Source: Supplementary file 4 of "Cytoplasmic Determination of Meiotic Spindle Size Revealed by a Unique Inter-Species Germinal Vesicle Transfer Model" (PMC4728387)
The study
The authors exchange the GV, the large nucleus of the immature oocyte, between mouse and pig oocytes, and ask whether nucleus or cytoplasm sets meiotic spindle size and the timing of maturation.

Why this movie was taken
It documents the method for making oocytes with pig cytoplasm and a mouse GV. The recipient is a pig oocyte (about 120 µm across) stripped of cumulus cells, centrifuged to make its GV visible, and enucleated through a slit in the zona pellucida. Isolated mouse GVs are placed in the same droplet; the small round bodies are probably these, but no label says so. A holding pipette (left) steadies the oocyte; a blunt pipette of about 20 µm inner diameter, driven by a piezo unit, works from the right. Transmitted light, no fluorescent marker, single panel. No clock or scale bar; frame interval and playback speed are not stated.

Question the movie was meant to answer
How is a mouse GV handled with the piezo pipette, and what happens to it and to the pig oocyte during the manipulation?

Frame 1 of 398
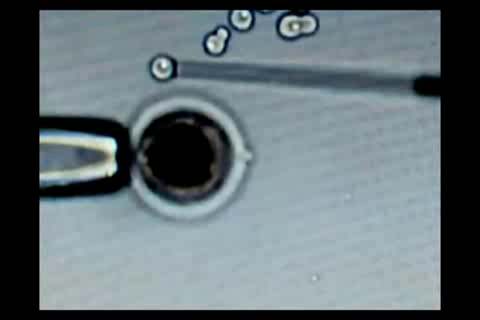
The pig oocyte is a recipient cell without its own nucleus, about to be given a mouse germinal vesicle (GV). A fully grown oocyte normally rests in prophase of meiosis I, its chromosomes enclosed in the GV. When Cdk1-cyclin B activity rises, the envelope breaks down, nuclear contents mix with the cytoplasm and a spindle assembles. Swapping GVs between species asks which compartment sets the timing of these steps and the spindle's size.

The oocyte looks intact: its ooplasm is round, and the zona pellucida surrounds it as an unbroken-looking pale shell, apart from a small projection opposite the holding pipette, probably the edge of the enucleation slit. Pig ooplasm is rich in lipid droplets, which scatter light and make its centre nearly opaque, so the frame cannot confirm that the pig GV is gone.

The small bodies outside are probably the isolated mouse GVs. They are roughly a quarter of the ooplasm's width, as expected for a mouse GV, and the inner spot in several could be the nucleolus. Two look double, perhaps carrying a bleb of membrane or cytoplasm. One rests at the mouth of the piezo pipette, still outside; being clearly wider than the bore, probably nearly twice as wide, it would have to deform strongly to enter.

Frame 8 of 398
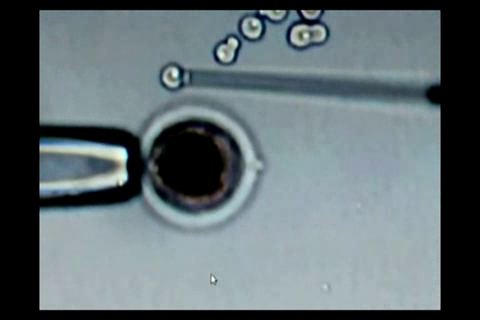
The mouse GV at the piezo pipette's mouth is starting to deform into the bore. Up to frame 7 it sat against the opening as a nearly round body; now a short pale tongue extends just inside the tip, while most of the body, including the spot that could be its nucleolus, remains outside. Gentle suction is the likely cause, though pressure itself cannot be seen.

The tongue's smooth outline suggests a pliable surface giving way without obvious rupture. In other cells, the lamina beneath the nuclear envelope resists this kind of bending. Here the leading part could be envelope, or a thin coat of cytoplasm and plasma membrane carried over from isolation; transmitted light cannot separate them.

The pig oocyte has not responded: its ooplasm stays round inside the zona, and the projection opposite the holding pipette is unchanged. Oocyte, GVs and pipettes shifted together, so the view moved rather than the cells.

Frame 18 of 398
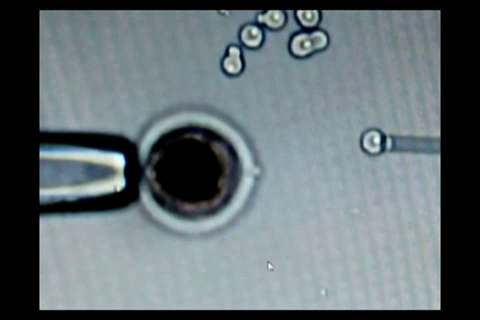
The mouse GV is now cargo: the piezo pipette carries it away from the other GVs to the zona projection side of the pig oocyte, the probable enucleation slit. It is not yet level with the projection and touches nothing there. Most of the travel falls between frames 13 and 15, a fast move or a cut.

Through this the GV neither detaches nor slips further in. Its body stays round, its inner spot remains outside the bore, and the pale tongue stays short. Surface tension or lamina stiffness probably balances gentle suction; in aspiration work on other cells, such a short tongue can hold steady where stronger suction would draw the body in. No leakage or collapse is visible.

The double body nearest the pipette's former position turned, its two lobes still together, probably in the pipette's wake, which favours a real attachment over chance overlap. The pig oocyte is unchanged.

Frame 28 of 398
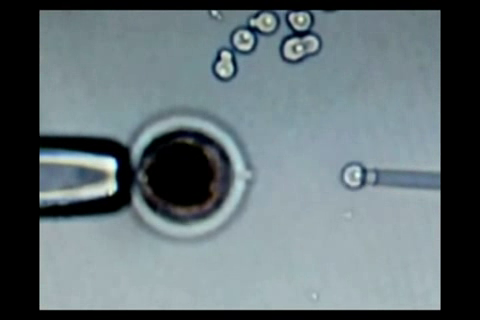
The mouse GV is now lined up with the projection on the pig oocyte's zona, the probable enucleation slit, and is still held at the mouth of the piezo pipette with little further entry. It moved mostly sideways, from beside the projection to level with it, and remains well short of the zona.

The pale tongue inside the bore is at most slightly longer, by roughly a fifth of its short length, while the body outside stays round and keeps both its width and its inner spot. The near balance I suggested earlier therefore survives the move. A small rise in suction or slow creep of the GV's surface could each account for so small a change; pressure is not visible, so the frames cannot decide. Nuclei aspirated inside other cells stretch at once and then flow slowly, with lamina and chromatin setting the rate [PMC7175345], but a thin cytoplasmic coat could flow in first here.

The pig oocyte and waiting GVs show no response; their small shared shift is movement of the view.

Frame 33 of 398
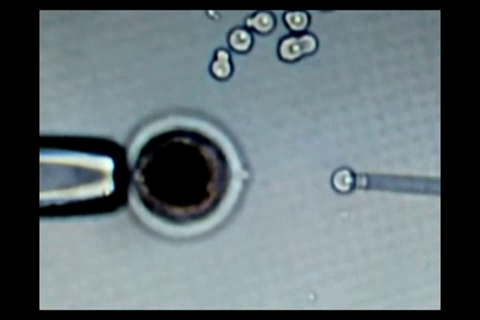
The mouse GV is holding its shape at the pipette mouth while it is brought slightly closer to the pig oocyte. After allowing for the shared shift of the view, it advances by about a quarter of its own width and drifts slightly off the level of the zona projection. It is still nearly an ooplasm's width away from the zona. All of this happens in one step between frames 30 and 31, with stillness before and after.

The pale tongue inside the bore stays the same length, and the rounded body outside, with its inner spot, does not shrink further. The entry seen up to frame 28 has therefore paused. This weakens steady creep as the explanation and fits a small suction change that has settled, although so brief an interval could hide slow creep.

The pig oocyte has not been touched, and its ooplasm and zona are unchanged.

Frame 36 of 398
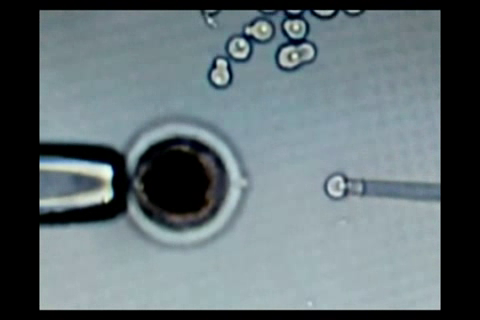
The mouse GV is being drawn into the piezo pipette again while it moves toward the pig oocyte. Its tongue inside the bore is about a third longer, and the rounded part outside looks marginally smaller, as expected if material flows from one to the other. The inner spot has shifted up to the pipette mouth, so if it is the nucleolus, it is about to pass into the narrow bore while most of the nucleus is still outside. The outline remains smooth, with no visible leakage.

Relative to the oocyte, the GV advances by about a quarter of its width and comes slightly closer to the level of the zona projection. Everything, including the whole view, changes in one step between frames 35 and 36. This repeats the earlier step, so the stillness between is probably repeated images; the pause I described at frame 33 is therefore weak evidence against creep. Either slow creep or small suction increases would fit.

The pig oocyte, still untouched, keeps its shape.

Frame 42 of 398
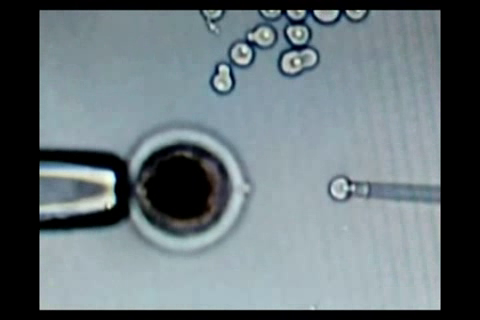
The mouse GV keeps entering the piezo pipette, slowly, while it is re-aimed at the pig oocyte. Allowing for the shared drift of the view, it barely moves toward the zona. It shifts sideways by roughly a fifth of its own width, in the last few frames, and is now level with the zona projection, the probable enucleation slit. That alignment would let the pipette use the existing opening rather than pierce intact zona.

The tongue lengthens by about a sixth, and the rounded part outside loses a little width. The bright inner spot now straddles the pipette mouth: part still lies in the rounded body, while a growing part shows just inside the bore. If this is the nucleolus, the densest part of the mouse nucleus is being carried through the constriction now, ahead of most of the nucleoplasm. The drifting view shows that several images are new, so the gradual movement is real and fits slow creep or a gentle rise in suction.

The GV's outline stays smooth, without visible leakage, and the untouched pig oocyte keeps its shape.

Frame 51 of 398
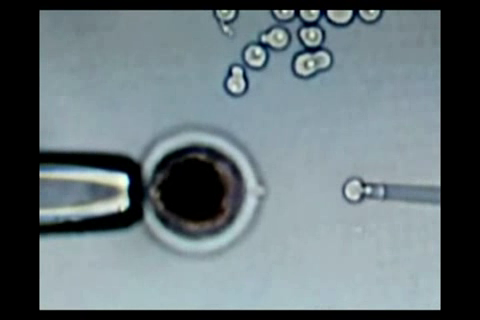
The mouse GV's nucleolus-like spot passes into the piezo pipette, although the GV as a whole is held at the mouth, level with the zona projection and no closer to the pig oocyte. At the start the spot straddled the opening; by frame 51 the rounded part outside no longer contains it and a single bright spot lies just inside the bore. The spot therefore moved from one side of the mouth to the other.

The tongue's far edge also shifts slightly deeper, by about a tenth of a GV width, and appears as a line across the bore beyond the spot. Spot and edge advance together, as expected for a nucleolus carried by nucleoplasm inside one deforming body. The nucleolus-like body is narrower than the bore, so it could pass without much squeezing of its own, whereas the envelope around it must stretch or fold. Entry is slow rather than arrested, which again fits creep or a gentle rise in suction.

GV, oocyte and waiting GVs otherwise shift together, so the view moved. The pig oocyte, still untouched, keeps its shape.

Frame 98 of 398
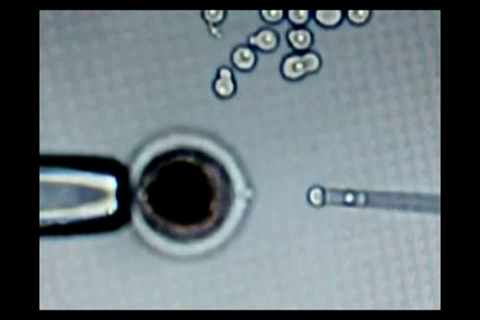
The mouse GV is now being drawn well into the piezo pipette, nucleolus-like spot first, and most of this deformation happens without rupture that I can see. The part outside has shrunk and flattened into a cap, while the bright spot inside the bore has moved nearly one GV width deeper. Material leaving the outside as the bore fills points to a real tongue, not medium drawn in ahead of it. The spot and the line beyond it keep their spacing, so they probably mark the nucleolus and the GV's leading edge travelling within one body.

Entry makes a small jump between frames 56 and 57, pauses until about frame 75, then continues slowly even after the pipette stops moving. The jump suggests a brief rise in suction; the slow phase fits gently rising suction or creep under load. Nuclei of other cells under constant suction show the same order, a fast stretch followed by slow flow [PMC7175345].

In two steps between these stages, the GV came about its own original width closer to the zona projection. It still does not touch the pig oocyte, which is unchanged.

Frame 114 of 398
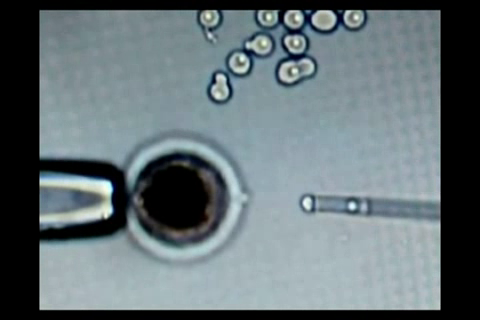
The mouse GV keeps flowing into the piezo pipette, slowly and without a pause, so it is now being held more as an elongated plug than as a ball on the tip. The cap outside shrinks, while the bright, nucleolus-like spot inside the bore moves deeper from the opening by about half an original GV width. The two changes run together in small, similar steps, as expected if one pliable body is passing from outside to inside.

This smooth entry fits viscous creep under constant suction or a gentle rise in suction; a sudden envelope rupture would more likely give a jump, and none is seen. The cap stays rounded, with no leakage visible, although a small tear could go unnoticed. The spot and the line beyond it keep their spacing, so nucleolus and leading edge still seem to travel as one unit, without the nucleolus sinking back as nucleoplasm flows past.

The pipette also edges toward the zona by about a quarter of a GV width. The pig oocyte remains untouched and unchanged.

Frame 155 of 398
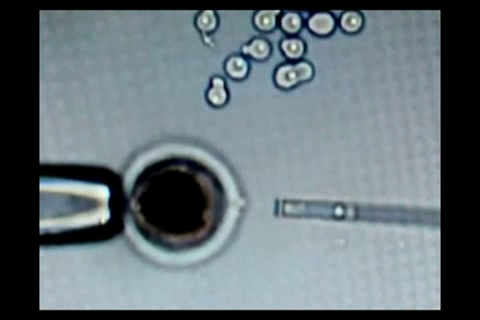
The mouse GV has now been swallowed by the piezo pipette, so it can be carried through a narrow opening without protruding. The cap outside shrinks steadily until about frame 141, when nothing is left at the mouth. A body nearly twice as wide as the bore must lengthen to fit, and the GV now fills a stretch of bore about three times its original width. That is about the length a sphere of this size needs in so narrow a tube, so little volume has been lost. The envelope and chromatin evidently yielded enough for this, although intact lamina or chromatin cannot be judged.

Entry continues after the cap disappears: the nucleolus-like spot and the leading edge beyond it move a further two-fifths of a GV width from the tip. By frame 155 a sharp rear edge lies just inside the mouth, with a thin space of medium between it and the rim. The pale segment next to it is therefore probably the GV's trailing part. Continuing inflow points to maintained suction, rather than recoil or relaxation of the GV itself.

The pipette also advances steadily by about one and a half GV widths toward the zona projection, stopping short of contact. The pig oocyte is unchanged.

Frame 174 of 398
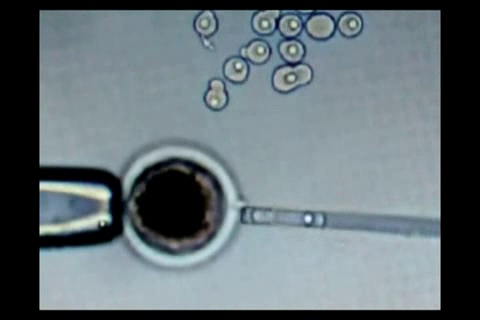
The mouse GV reaches the outside of the pig oocyte's zona as an elongated cargo, but it has not been delivered. The pipette waits for most of the interval, then covers about one and a half GV widths between frames 165 and 174, stopping beside the probable slit and slightly off its level. The tip appears to meet the zona's outer edge, but a flat view cannot prove contact. The zona shows no dent and the ooplasm stays round, so little force is reaching the egg.

The GV keeps its length and nearly its position in the bore through this move. Its nucleolus-like spot drifts only about a fifth of a GV width deeper, keeping its spacing from the leading edge beyond it, and its pale trailing part barely changes. Suction and resistance are now close to balance.

A late focus change sharpens outlines inside the bore and around the waiting GVs, so it says nothing about their health. The round spot now resembles the single spots in those GVs, which fits a nucleolus.

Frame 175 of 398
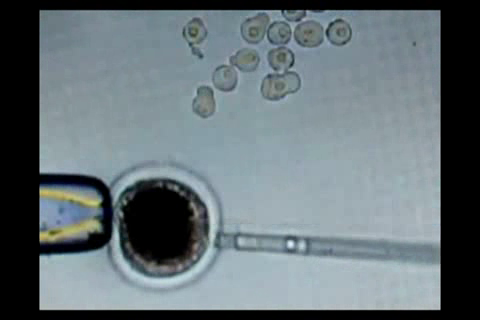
The pig oocyte may be taking its first mechanical load, while the mouse GV still waits inside the piezo pipette. The tip now overlaps the zona's outer margin. The egg has slid or rolled across the holding pipette by about half a GV width, and its ooplasm is slightly narrower along the line between the pipettes. Pressure through the elastic zona could do this, but the single-frame jump, probably a cut, also changes the focus, so the flattening is tentative. I see no penetration. The projection is no longer distinct: it may be under the tip, out of focus or turned away, so slit alignment is uncertain.

The GV lies slightly deeper from the tip, by about a quarter of a GV width, with a clear space of medium now between its rear edge and the rim. In the new focus most waiting GVs show one round inclusion inside a thin outline, as a mouse GV with a single large nucleolus should. The spot in the bore stays bright while theirs turn dull, probably because it lies at another height and the narrow bore bends light, so the difference does not argue against a nucleolus.

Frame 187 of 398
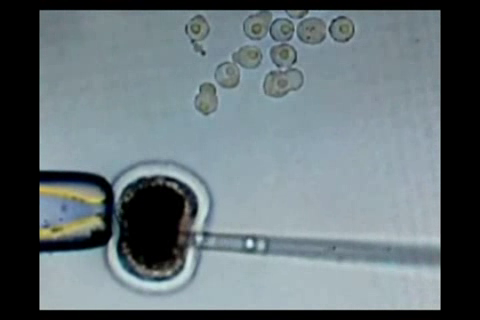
The pig oocyte is now clearly under load and yields as one soft, elastic body. As the pipette advances, zona and ooplasm fold inward together, and the opposite side dents against the holding pipette. By frame 187 the ooplasm is about a quarter narrower along the line between the pipettes and slightly longer across it, as expected when a nearly incompressible cell is squeezed. This confirms the loading I called tentative at frame 175. No cytoplasm escapes and the surface stays smooth, so the oolemma is probably still sealed.

The dent deepens until about frame 183 and then hardly changes, although the tip travels on by about a third of a GV width and comes to overlap the full thickness of the zona. Resistance has stopped rising with advance, so the tip is probably starting to pass through the zona, by a slit or a piezo-made hole; piezo pulses themselves are not visible.

The mouse GV's direction of travel has reversed. It has moved about two-thirds of a GV width toward the mouth, mostly by frame 183, closing the space behind its rear edge until that edge is flush with the rim. Its length hardly changes. Suction has probably eased or turned to gentle pressure; delivery is not yet visible.

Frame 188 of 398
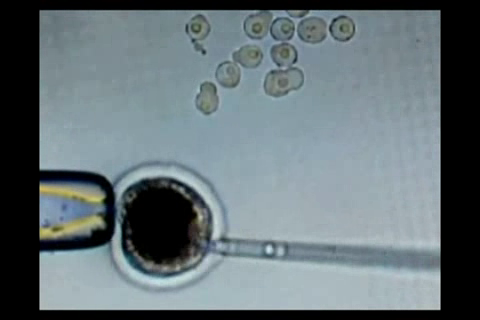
The pig oocyte springs back as the piezo pipette withdraws by nearly one GV width, so the squeeze was mostly elastic. Its ooplasm is close to round again, with slight flattening where it meets the holding pipette. The recovery without visible leakage supports a sealed oolemma. All this falls within one frame, a fast movement or a cut, so the recoil speed cannot be read.

The tip is now probably through the zona. Although the deep dent is gone, the pipette still spans the pale zona and reaches about the ooplasm's edge. A tip merely pressing outside should leave an indentation or come away from the zona during withdrawal. The deep push at frame 187 may therefore have been part of getting through the slit or a piezo-made hole; overlap above or below the egg is not excluded.

The mouse GV has not been delivered: the bright spot and the line beyond it keep about the same distance from the tip, so they moved with the pipette.

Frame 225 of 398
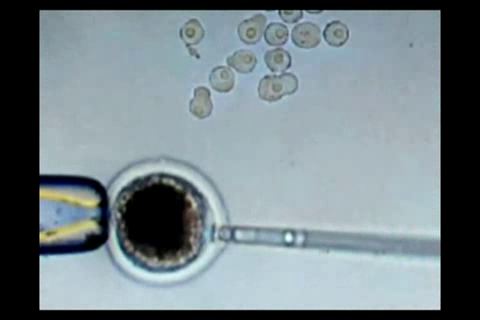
The pig oocyte settles back to its resting shape with the piezo pipette now probably lodged through its zona, and the mouse GV is drawn back rather than delivered. As the pipette is moved sideways, the egg slides along the holding pipette with it, which overlap alone would not explain. The flattening beside the holding pipette fades. The zona relaxes outward on the piezo side, opening a gap from the ooplasm in which the tip appears to end. That places it in the perivitelline space, next to a smooth and probably sealed oolemma.

Between frames 194 and 207 the GV moves about half its original width deeper, then holds. This reverses the outward drift before frame 188 and suggests renewed suction. Its pale rear part, its nucleolus-like spot and its leading edge shift together and still span about three GV widths, so the whole GV remains in the bore. As its rear edge leaves the zona, a small ring appears where the pipette crosses it, perhaps the tight zona collar refracting light, perhaps a zona fragment.

A small point on the zona, about a quarter turn away, might be the old projection, leaving the use of the existing slit uncertain.

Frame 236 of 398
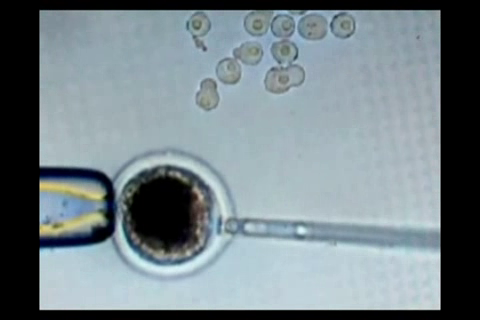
The mouse GV is still being held back in the piezo pipette rather than delivered: it is drawn slightly deeper while the pig oocyte rests. Allowing for the shared drift of the view, the nucleolus-like spot moves about a fifth of a GV width away from the tip, mostly between frames 228 and 231, and then holds. A brief, small increase in suction would explain this. The hold I described after frame 207 was therefore not final.

The GV's pale rear edge moves the same way by about half as much, so the plug shifts largely as one piece and stretches only slightly. The small ring where the pipette crosses the zona keeps its place while the GV moves, so it is not part of the GV. It may be the zona collar refracting light, although a zona fragment fixed there remains possible.

The tip, zona and ooplasm keep their relative positions. The oolemma stays smooth without being pulled toward the mouth, so this suction is not visibly gripping the egg.

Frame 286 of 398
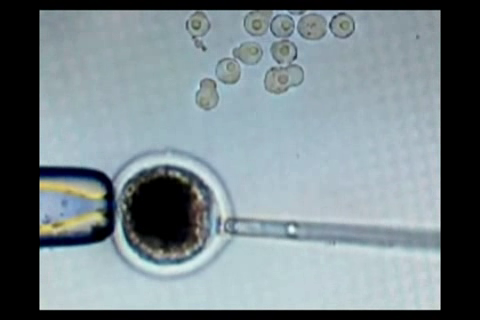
The mouse GV is now being moved back toward the pipette mouth, after being held still for most of the interval, and has not visibly been delivered. Allowing for the shared drift of the view, the nucleolus-like spot keeps its distance from the tip until about frame 269. It then approaches by roughly a third to half a GV width by frame 286. Suction has probably given way to gentle pressure, since the pipette and egg do not move relative to each other.

The GV's pale rear part moves by the same amount, so the plug travels as one piece without visible compression. Its rear edge, which will now enter the egg first, closes on the fixed ring where the pipette crosses the zona, and the boundary between them becomes indistinct. The ring does not move with it, as expected if it belongs to the zona crossing rather than to the GV.

The pig oolemma stays smooth, and the perivitelline space does not visibly widen, so little material has been expelled. Close placement without piercing would suit later membrane fusion, but fusion is not shown.

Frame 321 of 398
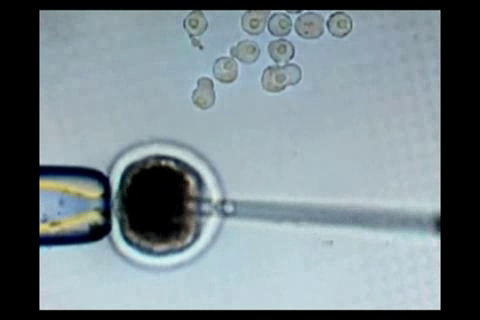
The mouse GV is pushed through the pig oocyte's zona, and by frame 321 nothing of it can be seen behind the zona. Up to frame 312 its nucleolus-like spot creeps forward by about two-thirds of a GV width while pipette and egg keep their positions, as gentle pressure would do. The pipette then advances: from frame 314 its walls can be traced across the perivitelline space and onto the ooplasm's margin. Over the next few frames the spot travels about two more GV widths, reaches the zona crossing at frames 319 and 320, and is gone beyond it at frame 321, together with the edge that trailed it. The ring that remains was there before the GV arrived and stays fixed to the zona, so it is not the nucleolus.

The pig oocyte shifts sideways with the pipette, and its ooplasm flattens on the piezo side, consistent with pressure from the tip. The oolemma may be indented or pierced, or the tip may lie above or below it; no cytoplasm leaks out.

The visible pipette beyond the zona looks shorter than the elongated GV, so part of the GV has probably left the mouth, unless opaque ooplasm hides a deeper tip. No round GV appears beside the oolemma, and fusion cannot be inferred.

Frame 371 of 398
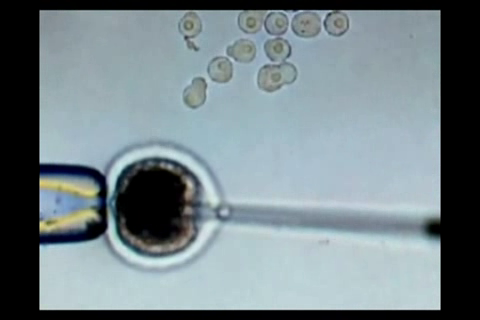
The pig oocyte now holds the piezo pipette steadily, with the mouse GV somewhere beyond the zona: either released against or into the ooplasm, or still partly within the hidden tip. The tip is probably pressed against or just through the oolemma. No part of the elongated GV is visible in the bore outside the zona, and none returns there during the interval. The small ring beside the zona is the mark of the crossing seen earlier, not the nucleolus.

Early in the interval, a dark boundary far back in the pipette moves nearly one GV width toward the egg, then retreats by about half that distance by frame 366. The bore and the zona crossing do not make the same excursion, so this is more likely a liquid front than the pipette's own shoulder. It would report a push of pressure, which could finish clearing the GV from the mouth, then a mild draw-back. Such a draw-back might pull on the oolemma, but no membrane or cytoplasm is seen entering the bore.

The zona forms a small cone around the pipette, as a tight elastic hole would. A pale notch persists at the ooplasm margin, without visible leakage; it could be the tip, an indentation or emerging material. No round GV appears in the perivitelline space, while opaque ooplasm could hide one, so a GV inside the cytoplasm and one still in the tip both remain possible.

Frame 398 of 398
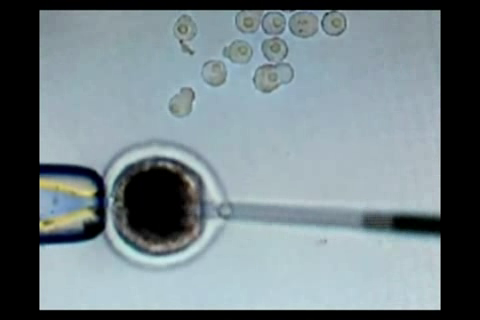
The piezo pipette is flushed hard toward the pig oocyte, which would drive out any part of the mouse GV still in the tip, but a released GV is still not visible. The dark front in the pipette advances nearly five GV widths toward the egg, fastest between frames 383 and 388. It then jumps back more than three widths, mostly between frames 392 and 393. Since the zona crossing barely moves, this is a liquid front: a strong push, then suction or release of pressure. The push could displace more than twice the GV's volume.

The pig oocyte relaxes, partly during the push and partly as the front jumps back. Its ooplasm becomes a little wider between the pipettes, by less than a tenth, and the pale notch largely disappears. A punctured oolemma springing back, slight tip withdrawal or added volume would all explain this. No cytoplasm leaks visibly, and no round GV appears in the perivitelline space or is drawn back into the bore.

Some nearby waiting GVs drift, one of them already before the push, so slow flow in the droplet is a better explanation than the push alone. The movie ends with the GV's final place, envelope integrity and any fusion unresolved.

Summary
A mouse GV, probably within a thin coat of cytoplasm and membrane, was used as deformable cargo for a pig oocyte whose own GV should already have been removed. Suction first drew a short tongue into the piezo pipette (frame 8). The body was carried to the probable zona slit and entered in stages: its nucleolus-like spot passed the mouth by frame 51, and nothing was left outside by about frame 141. It then filled about three of its original widths of bore, with no visible rupture or loss of volume. The pipette reached the zona by frame 174. Pig ooplasm and zona folded inward together (frame 187) and sprang back almost completely (188), leaving the tip probably through the zona. The GV was drawn back (194–236), held, then moved toward the egg from about frame 269. Between frames 314 and 321 the pipette advanced to the ooplasm margin and the GV, with its nucleolus-like spot near the trailing end, passed through the zona crossing and out of sight. A liquid front later surged toward the egg (383–388) and jumped back (393). The GV did not reappear in the bore, so delivery beyond the zona is likely. No released GV was seen, and no cytoplasm visibly leaked.

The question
Largely answered for handling, partly for the outcome. The GV is held by suction, squeezed into a bore about half its width (frames 8–155), carried to the zona (174), brought into a pipette lodged through the zona (187–225), and pushed through the zona crossing (314–321). The pig oocyte responds as an elastic, probably sealed cell: it dents, recovers, and later flattens where the tip meets it (187, 188, 321–398). The end is unclear. The GV lies beyond the zona unless opaque ooplasm hides a tip still holding it, but the movie does not show whether it rests against the oolemma or inside the cytoplasm, whether its envelope survived, or whether membranes fused. Use of the original slit is also unproven.

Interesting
1. The GV entered in bouts and lengthened about threefold without visible rupture, and its nucleolus-like spot kept its distance from the leading edge. Its envelope, lamina and chromatin may be pliable, or a cytoplasmic coat may have cushioned them; in the same study's film of nuclear removal, the body leaves an oocyte trailing a membrane tether, which supports such a coat. Deformation is certain; its cause is not. Record pressure during aspiration, image labelled lamin and DNA, and test for leakage of a nuclear-import reporter.

2. The pig oocyte regained its shape after narrowing by about a quarter. Cortical tension and an elastic zona probably share this response; I am confident of the recovery, not of the source. Compare zona-free eggs and actin-depolymerised eggs under measured load, and check later spindle assembly.

3. The waiting bodies differ: some carry lobes, and a larger one lacks the single clear inner spot (frames 155, 225). They may carry different amounts of mouse cytoplasm, and some may not be single GVs. The variation is clear; its identity is a guess. Stain DNA, lamin and plasma membrane, then relate carried cytoplasm to maturation timing and spindle size.

